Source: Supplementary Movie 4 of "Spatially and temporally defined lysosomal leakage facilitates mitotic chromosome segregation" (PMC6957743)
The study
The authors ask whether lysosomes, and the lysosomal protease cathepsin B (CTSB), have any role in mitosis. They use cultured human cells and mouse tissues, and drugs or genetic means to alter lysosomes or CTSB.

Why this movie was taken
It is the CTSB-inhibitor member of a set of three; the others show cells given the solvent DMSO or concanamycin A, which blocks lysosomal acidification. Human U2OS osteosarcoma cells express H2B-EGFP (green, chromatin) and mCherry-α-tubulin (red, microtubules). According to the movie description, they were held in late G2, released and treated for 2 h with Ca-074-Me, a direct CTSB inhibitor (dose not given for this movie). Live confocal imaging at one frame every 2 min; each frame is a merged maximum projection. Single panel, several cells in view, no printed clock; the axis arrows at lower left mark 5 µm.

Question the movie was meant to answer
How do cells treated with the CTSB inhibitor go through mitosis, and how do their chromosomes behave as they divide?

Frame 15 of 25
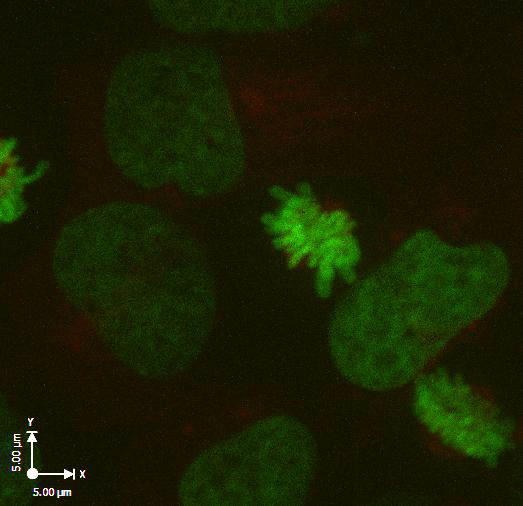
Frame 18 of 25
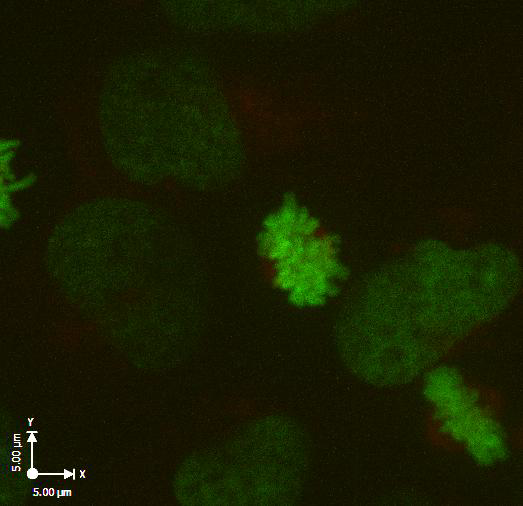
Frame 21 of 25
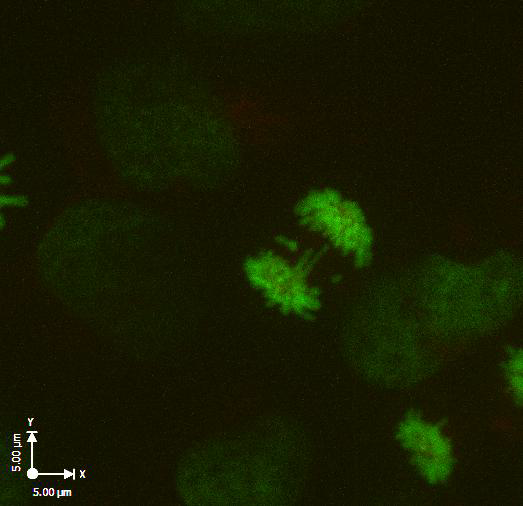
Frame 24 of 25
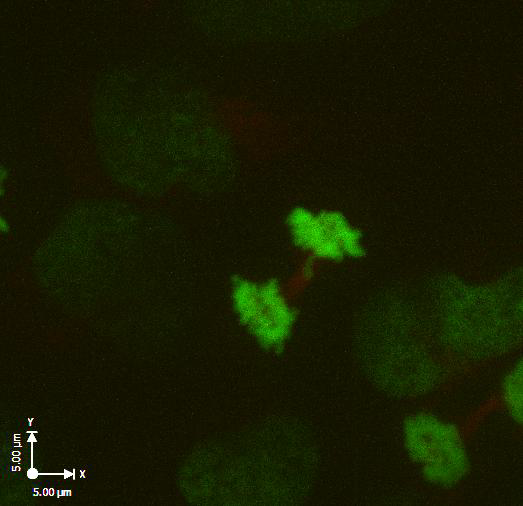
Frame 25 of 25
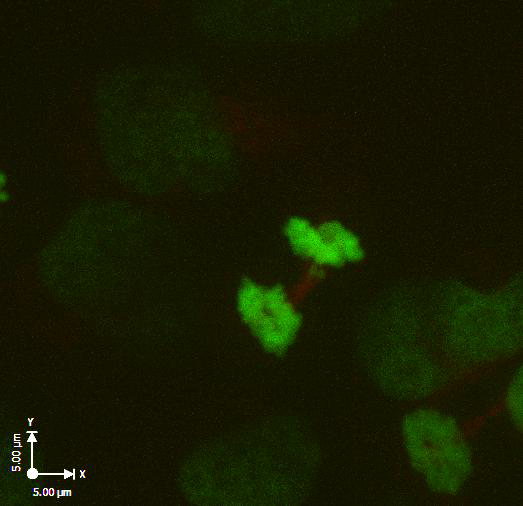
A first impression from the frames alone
A thin chromatin thread persists into late anaphase, then lets go near the set where its base looked thickest and is left on the opposite set. Seen: at 40 min two or more thick bases rise from the set farther from the interphase neighbour's upper side, and a thin H2B-positive thread runs on toward the other set. At 42 min a single thread nearly spans the gap. At 44 min it is faintest beside the first set, and at 46-48 min only a stalk, then a tuft, remains on the other set. Known: trailing arms are common in early anaphase, and residual catenation or cohesion can leave chromatin threads. Inference: the link was probably released or broken near one set rather than mid-gap and then recoiled. This fits resolution at one distal site, such as a chromosome end, better than gradual shortening from both sides. With CTSB inhibited it fits impaired chromatid resolution, but spontaneous U2OS error remains possible.

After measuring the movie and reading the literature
Chromatin bridge parts beside one chromosome set
In one dividing cancer cell given a cathepsin B blocker, a thin DNA thread linked the two separating chromosome sets for about four minutes and then faded most clearly beside one set, leaving a remnant on the other that may also contain a loose DNA fragment.

The tests that would settle this finding cannot be run here: the movie has no telomere, centromere or ultrafine-bridge marker, no z stack and no frames between the two-minute steps. Break site, recoil, chromosome-end origin and any role for cathepsin B are therefore untested.

What is seen is one thread, in 1 of 2 anaphases of this movie. When chromosomes separate, the two sets should come apart cleanly; in the central cell a thin H2B-positive thread joins them at 40-44 min. In frame 22 it is continuous, about 13 or more grey levels above its flanks at the printed points, with background SD 1.1. It is not in frame 20, still a disc.

The first reader said that it lets go near the lower set and is left on the upper one. The outline holds. A tapered base, presumably a trailing arm, rises from the lower set in frame 22 and is gone in frame 23, where signal drops to background beside that set. A stalk and then a tuft remain on the upper set only. Several measurements go against the simple story. Frame 23 has a second dip beside the upper set, so the thread may have been failing at both ends. A loose chromatin dot in the gap vanishes as the tuft appears, and the two-lobed tuft is brighter than the thread was; it may be thread plus fragment. Signal of the sets drifts upward by about 19%, which limits such sums.

Elsewhere, one of two CTSB-siRNA cells has a bridge lasting about eight minutes that parts, but with stubs on both sets. Thus a one-sided remnant is seen in 1 of 2 bridges. Three DMSO, three concanamycin and one control-siRNA anaphase show no persistent thread. Two of four against none of four controls is not significant, and concanamycin gives no support.

The paper reports these bridges: more segregation errors under Ca-074-Me, mainly telomere-positive bridges with central telomeres, and a still of the siRNA bridge. I found no account of where one parts, but Supplementary Figs 3 and 5 were read only in part as text. The nearest opened paper, PMC4718638, shows that a minority of bridges break in anaphase and that some detach; PMC5813243 describes one-sided inheritance of ruptured arms.

I conclude that this is an ordinary anaphase bridge in one cell, with its clearest gap beside one set. Central telomeres would predict mid-bridge release, so the position does not favour the paper's telomere model.

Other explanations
These overlap and do not sum to 1.
(1) The tuft contains the fragment swept up by the closing furrow. For: the dot vanishes as the tuft appears; tuft brighter than thread and two-lobed. Against: an unbroken stalk already joins the upper set in frame 24; the dot could have left the imaged volume or gone behind a set. Contribution about 55%; tuft entirely the dot about 10%.
(2) The stalk is a separate trailing arm of the upper set. For: projection only. Against: no comparable arm at that spot in frames 22-23. About 10%.
(3) No break: the link became too H2B-poor to see or left the z range. For: interphase nuclei fade late in the movie. Against: mitotic sets keep their signal and the remnant changes shape. About 25%.
(4) Detached at both ends, then moved onto the upper set. For: two dips in frame 23. About 20%.
(5) Spontaneous U2OS error unrelated to the drug. For: baseline bridges in DMSO; counts here too small. Cannot be separated for one cell.

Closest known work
Nearest opened: PMC4718638 (passages): chromosome bridges followed through mitosis in human cells; a small number break in anaphase, most persist; includes an early G1 cell whose bridge is detached from both daughter chromatin masses. Same: an anaphase bridge that parts or detaches. Differs: bridges from fused chromosomes, not CTSB inhibition.
PMC6957743 (source, opened in part): same cells and drug; bridges counted and shown, site of parting not described in what I read.
PMC5813243 (opened, passages): HeLa and U2OS; sister chromatid axes rupture before the linking DNA breaks, and lagging pairs co-segregate to one daughter. Same: one-sided inheritance. Differs: 53BP1 depletion, ultrafine bridges labelled.
Abstract only: PMC2938479 (stretching and recoiling in yeast anaphase); PMC10307639 (acentric fragments inherited together by one daughter).
Left as new: only a single, ambiguous description of which set kept the remnant in one Ca-074-Me cell.

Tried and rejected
Thread as noise: rejected; core is at least about 13 grey levels above flank at the printed points along the frame-22 plateau, with background SD 1.1 and one narrow plotted dip near the upper set. Duplicated or spliced frames: none. Loss of the thread by bleaching alone: unlikely, mitotic sets do not fade, although interphase nuclei do. Threshold split of small objects not used for the signal budget, because set edges merged with the thread. Shifted 'control corridors' ran into chromatin (maximum 63) and failed as a control; the empty gap in frames 24-25 is the usable negative. Red-channel overlap unreadable through compression. One plotting script failed part-way and was redone.

